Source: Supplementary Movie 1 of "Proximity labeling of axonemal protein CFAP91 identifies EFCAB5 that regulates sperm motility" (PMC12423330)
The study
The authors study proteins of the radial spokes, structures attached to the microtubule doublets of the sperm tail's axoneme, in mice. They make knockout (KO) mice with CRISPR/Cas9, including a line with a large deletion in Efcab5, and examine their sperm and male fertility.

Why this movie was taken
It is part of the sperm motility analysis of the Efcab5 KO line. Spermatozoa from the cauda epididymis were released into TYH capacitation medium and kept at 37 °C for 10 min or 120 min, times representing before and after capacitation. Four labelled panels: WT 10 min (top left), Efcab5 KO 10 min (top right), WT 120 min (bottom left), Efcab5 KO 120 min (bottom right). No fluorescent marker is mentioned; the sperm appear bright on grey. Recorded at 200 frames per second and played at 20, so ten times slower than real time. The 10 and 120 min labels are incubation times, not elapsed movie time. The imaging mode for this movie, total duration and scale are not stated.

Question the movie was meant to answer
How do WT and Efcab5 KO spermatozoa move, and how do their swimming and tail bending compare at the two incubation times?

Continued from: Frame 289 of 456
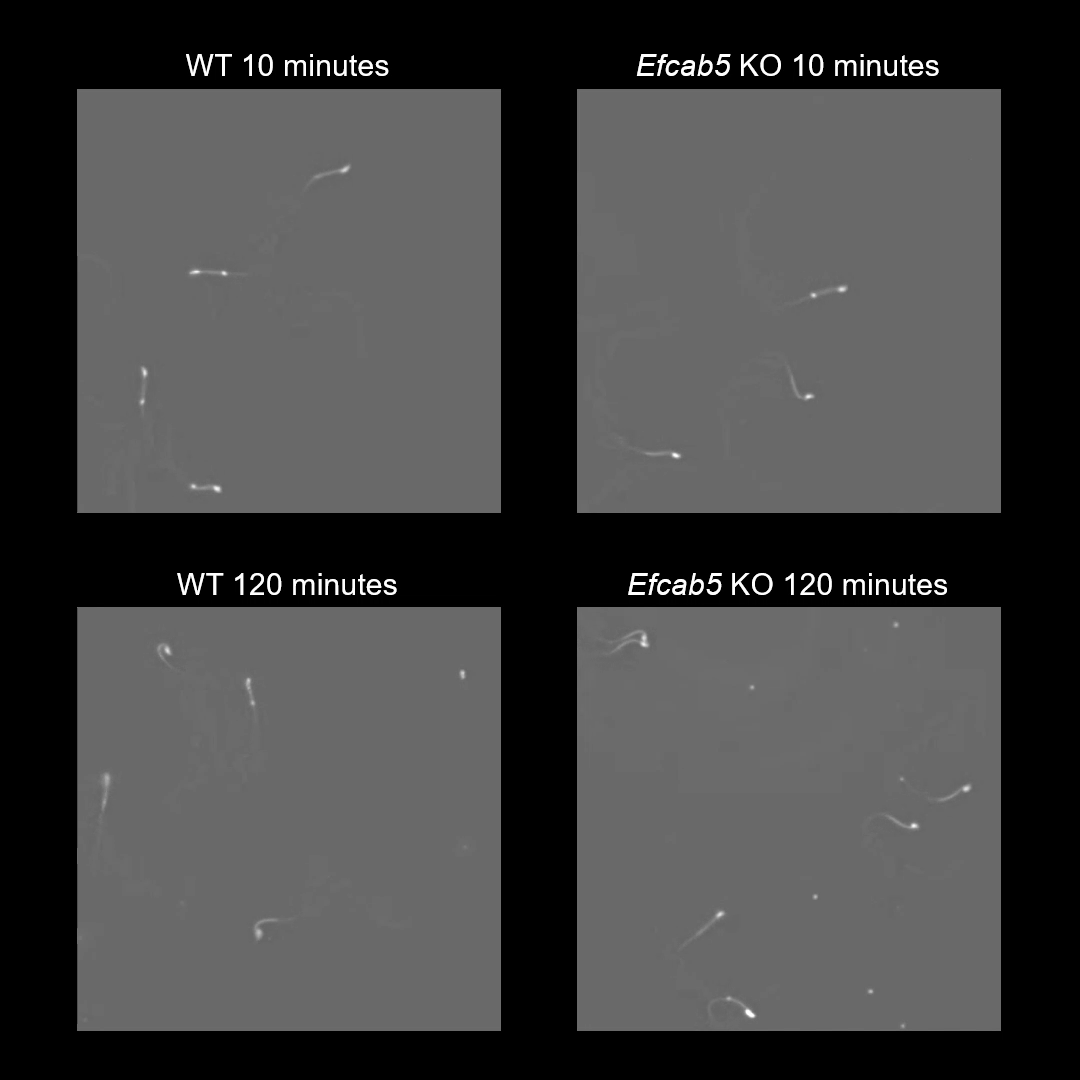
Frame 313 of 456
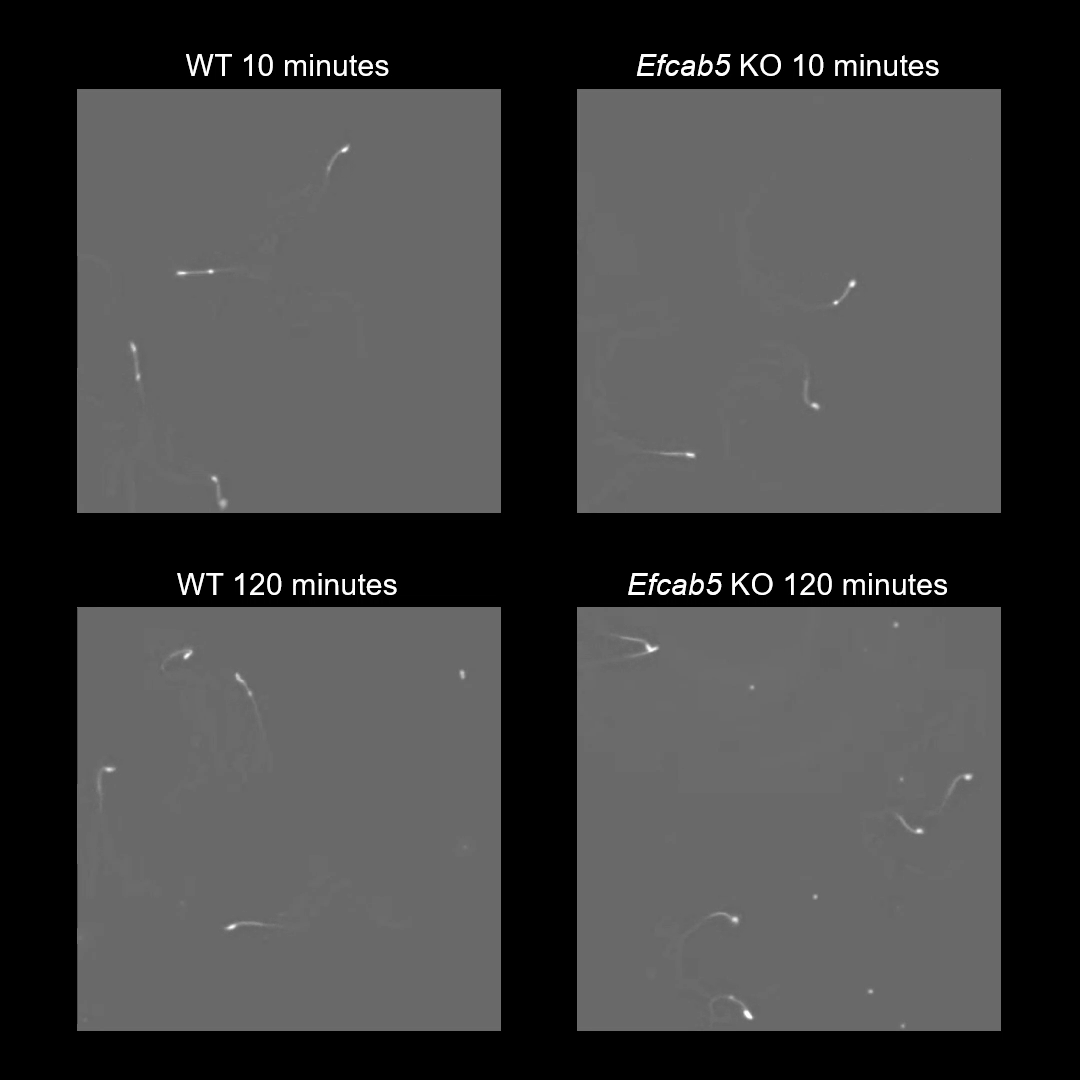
At 120 minutes, WT sperm release their prolonged bends but do not necessarily switch sides. Over this 0.08 s, the uppermost WT cell uncurls within about 30–40 ms, stays nearly straight with a narrow, bright head, then bends again toward its old side. This suggests that one dynein group relaxes and then regains dominance, an asymmetry compatible with hyperactivation. The lowest WT cell loses its hook within about 10–20 ms, curves slightly the other way, then bends back to its old side.

KO cells at 120 minutes keep a steadier rhythm: the edge-most one repeats its bend every 55 ms (18 Hz), and the lower swimmer in about 60 ms. The KO cell that came to rest still does not progress although its tail beats. The paired KO heads stay joined while their tails splay apart, which favours adhesion over purely hydrodynamic coupling.

At 10 minutes, a lower-left WT cell repeats about every 36 ms (27 Hz) and KO cells every 40–50 ms. One KO cell now beats with smaller, less one-sided bends. The KO heads gain less than most WT heads, but about as much as the central WT cell.

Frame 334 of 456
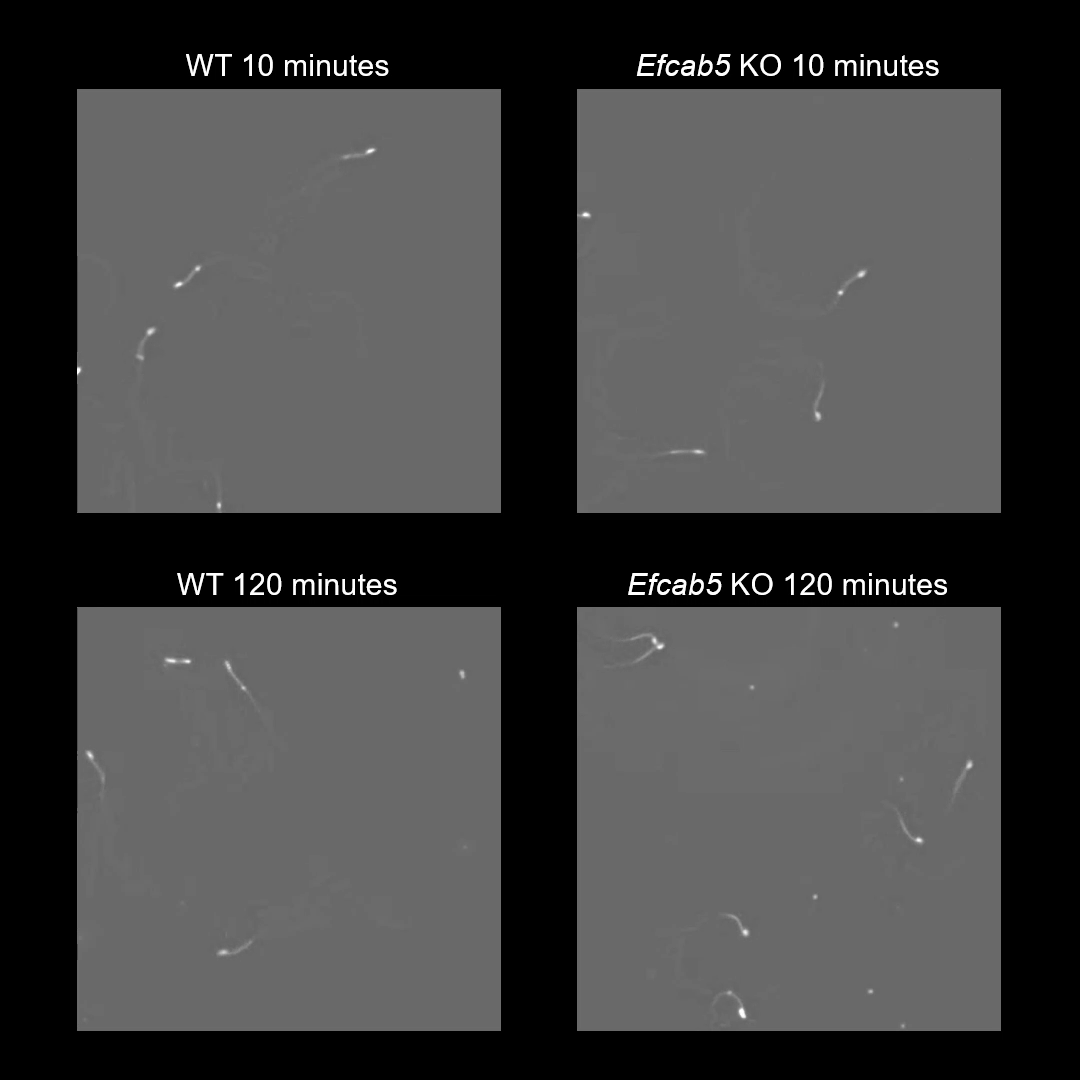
At 120 minutes, WT sperm again spend unequal time on the two sides of the beat. Over this 0.07 s, the edge WT cell keeps its hook until near the middle, about 40 ms in all, then straightens and bends slightly the other way. The uppermost cell stays hooked for most of the interval before opening into an edge-on, almost straight view. The lowest makes the largest change, swinging from a hook on one side to a deep bend on the other. In the two cells that swap sides, a roll and a dynein switch would look alike.

KO cells at 120 minutes keep cycling: the lower swimmer goes from one curve to the opposite and back in about 60 ms (16 Hz), already on its second lap. The KO cell beside it beats with its head nearly fixed. The paired KO heads stay together although their tails move separately.

At 10 minutes, two KO cells rehook in about 40–45 ms, within the WT range, but all gain less ground than the WT cells. The KO cell with shallower, less one-sided bends also turns more slowly, as expected if bend asymmetry steers the cell.

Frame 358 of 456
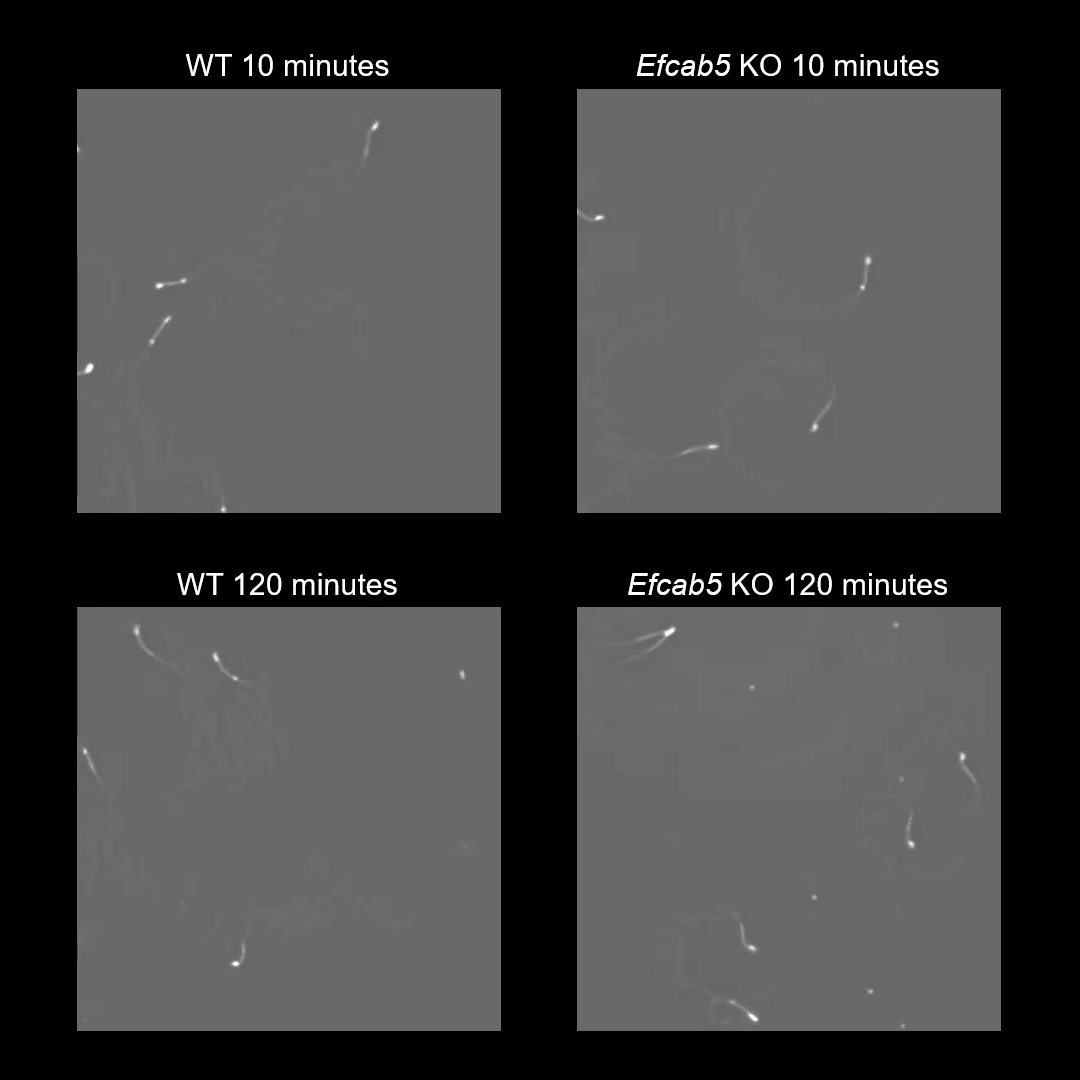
At 120 minutes, a WT sperm that had pivoted on one-sided hooks now travels. Over this 0.08 s, the uppermost cell straightens, arches to the other side of its earlier hooks for about 20 ms, then swings to a slight opposite curve, and its head advances farther than that of any other WT cell here. Asymmetric bending thus alternates with spells of progress. Its neighbour bends only shallowly, while the lowest cell starts another one-sided bend and keeps it for at least 40 ms.

KO cells at 120 minutes keep their regular cycle: the lower swimmer rebends in about 60 ms (16 Hz) along its circle. The caught KO cell rebends about every 40–55 ms while its head barely moves. The paired KO cells advance together with heads joined.

At 10 minutes, a lower KO cell and two WT cells repeat every 40 ms or so (25 Hz), yet the KO heads gain only about 60–70% of the WT distance. A KO cell swims in at the field edge where another had left, on the course expected if that cell had looped outside, though its identity cannot be proved.

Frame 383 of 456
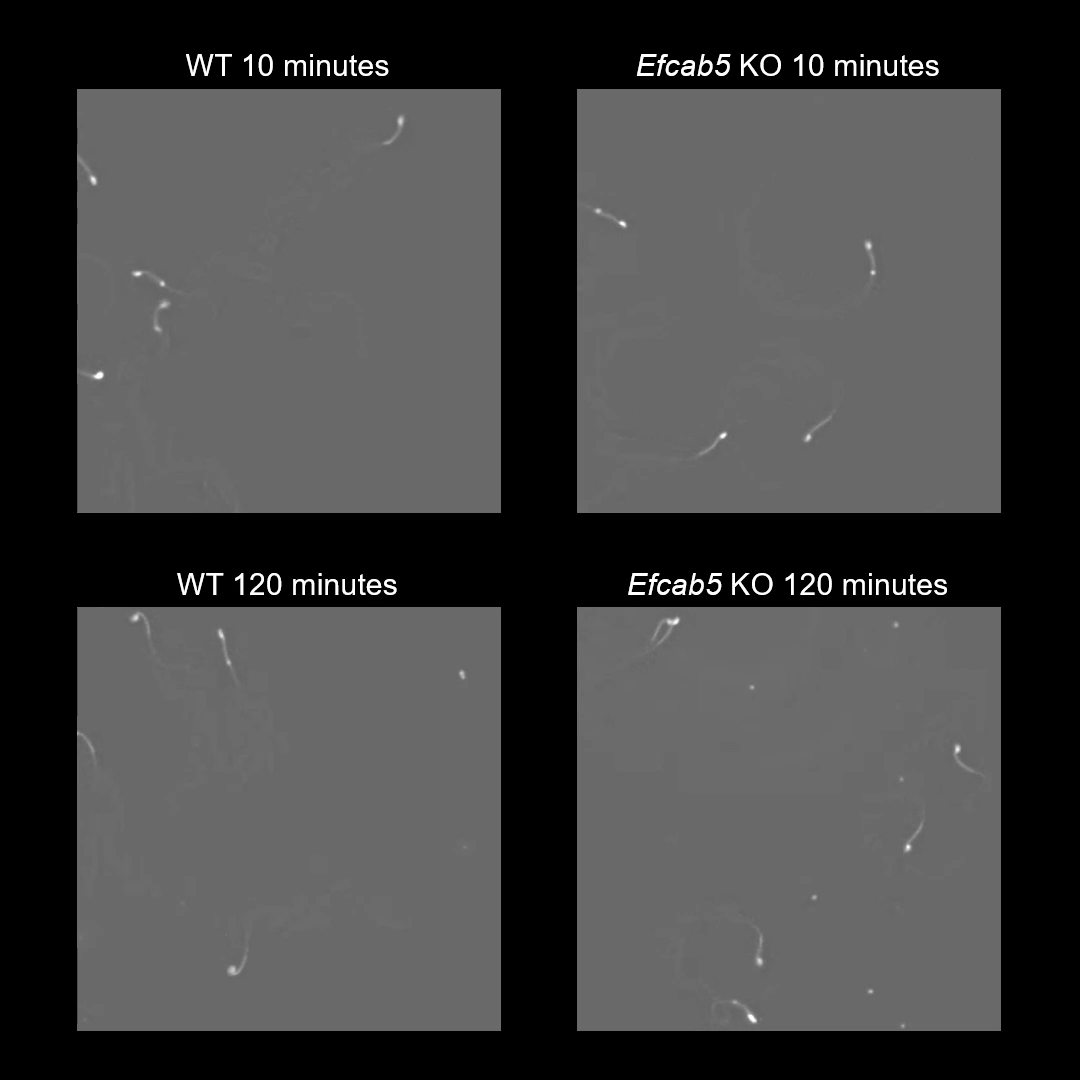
WT sperm at 120 minutes hold one-sided bends again, in two cells at once. Over this 0.08 s, the uppermost cell passes from a slight curve through straight, hooks the opposite way and stays hooked for at least 40 ms. The lowest cell keeps a deep bend on one side throughout, extending the bend it had begun earlier to about 0.13 s. The third WT cell in clear view deepens a bend and relaxes it within the same interval, so long dwells still vary between cells.

KO cells at 120 minutes continue at a faster, regular rhythm: the edge-most rebends in about 60–65 ms (16 Hz) and the lower swimmer in about 45 ms. The caught cell beats about every 40 ms with its head nearly fixed. The joined pair bend their tails the same way nearly together, so adhesion or fluid coupling may synchronise them at times.

At 10 minutes, two KO cells rebend in about 40–45 ms and the central WT cell in 40 ms. WT heads move farther than KO heads, and the KO cells keep curving: the small lower circle is now closed.

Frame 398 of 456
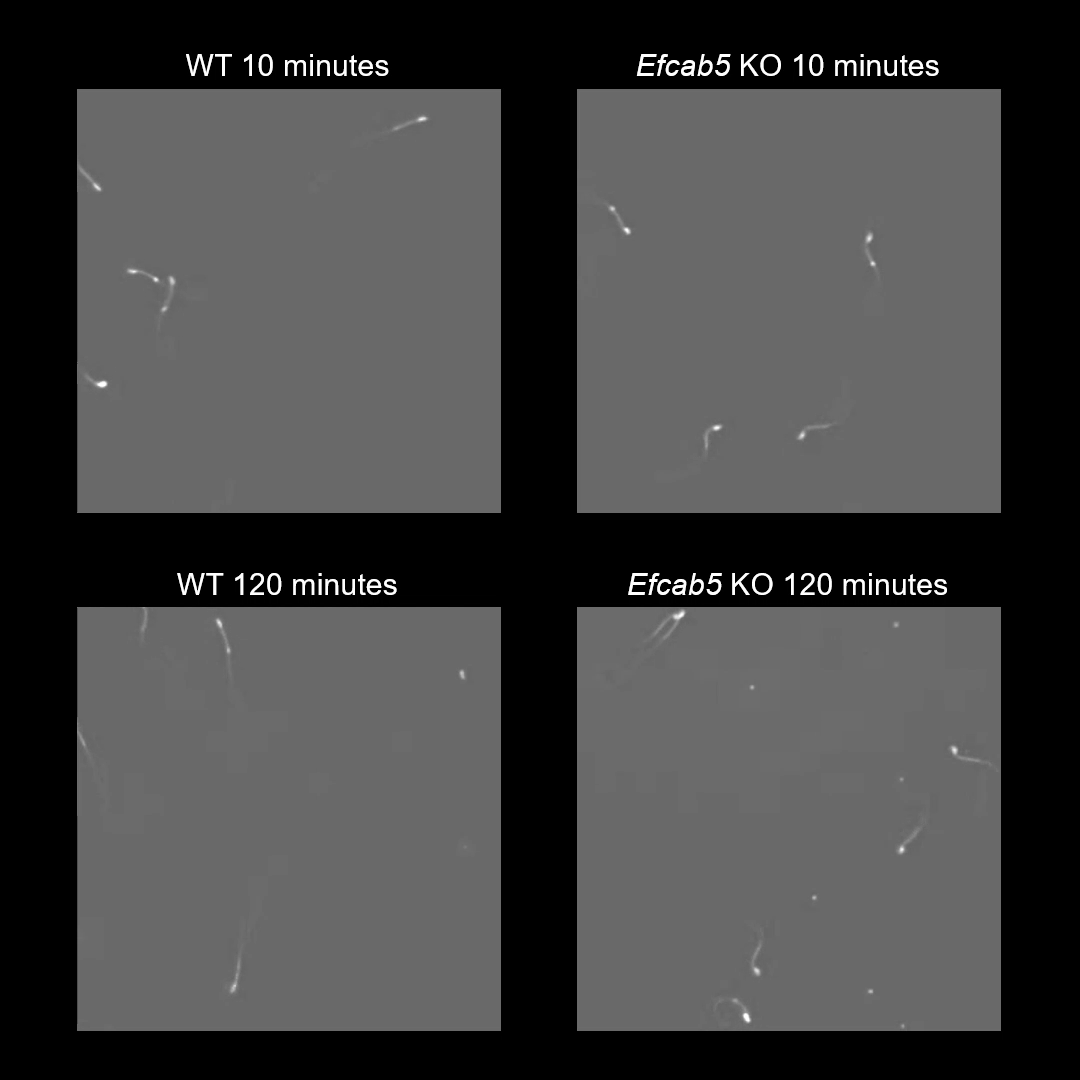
WT sperm at 120 minutes release deep bends quickly but do not all switch sides next, as if dynein relaxation and opposite-side activation can be separated. Over this 0.05 s, the lowest cell loses its hook within about 20 ms, then stays nearly straight for about 30 ms as its head advances. The uppermost cell instead unhooks in about 20 ms, takes a slight opposite curve and swims out of view. Its neighbour bends only shallowly.

KO sperm at 120 minutes keep their own side: the edge-most one straightens, passes slightly beyond and starts to bend again in its usual direction, and its neighbour deepens its hook on the side it has favoured. The joined pair advances with both tails extended.

At 10 minutes, the more central WT cell of the close pair advances farther than the KO heads; its neighbour, which repeats its bend in about 40 ms (25 Hz), moves no farther than they do. Over so short a time yaw dominates, so distance alone says little; the steady turning of every KO cell is the firmer difference.

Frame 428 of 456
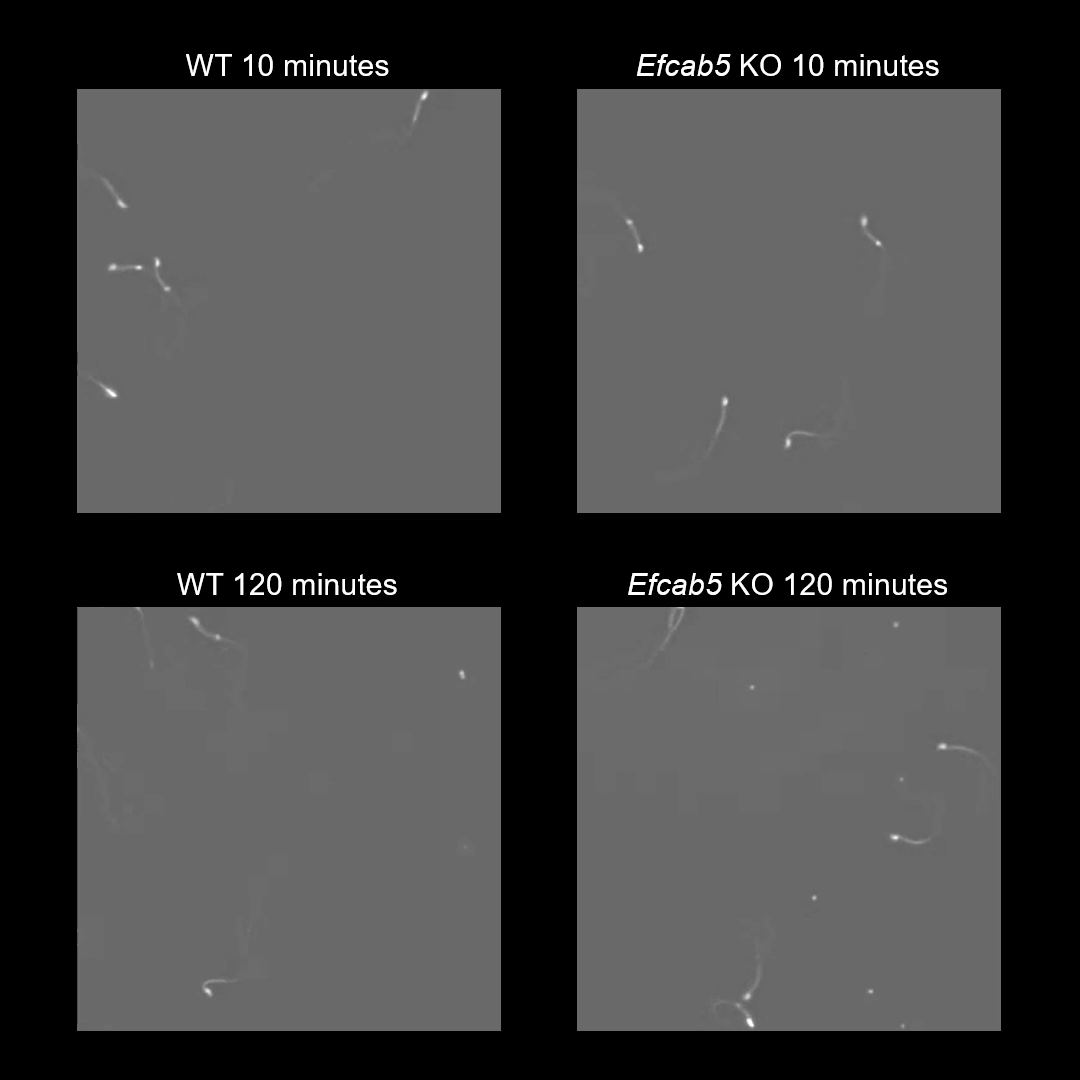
After 120 minutes, the lowest WT sperm moves from a long near-straight phase into a deep hook. Its tail stays straight or only mildly curved for the first 50 ms of this 0.1 s, extending the earlier phase to about 0.08 s, then hooks within about 20 ms and stays hooked for at least 30 ms. Its head swings largely sideways, so this bend turns the cell more than it advances it. Its upper neighbour hooks twice about 50 ms apart (20 Hz), without that dwell.

Among KO cells at 120 minutes, the edge-most one bends more deeply than before on its usual side, straightens and rebends, and the lower swimmer, following its circle, arrives at the caught cell. The joined pair carries its heads out of view after a curved course, so adhesion does not stop propulsion.

At 10 minutes, KO cells rehook about every 33–50 ms (20–30 Hz). One KO head moves as far as the central WT head, but the others gain less than the freely swimming WT cells. A bright WT cell at the edge is slow, so not every WT cell swims well.

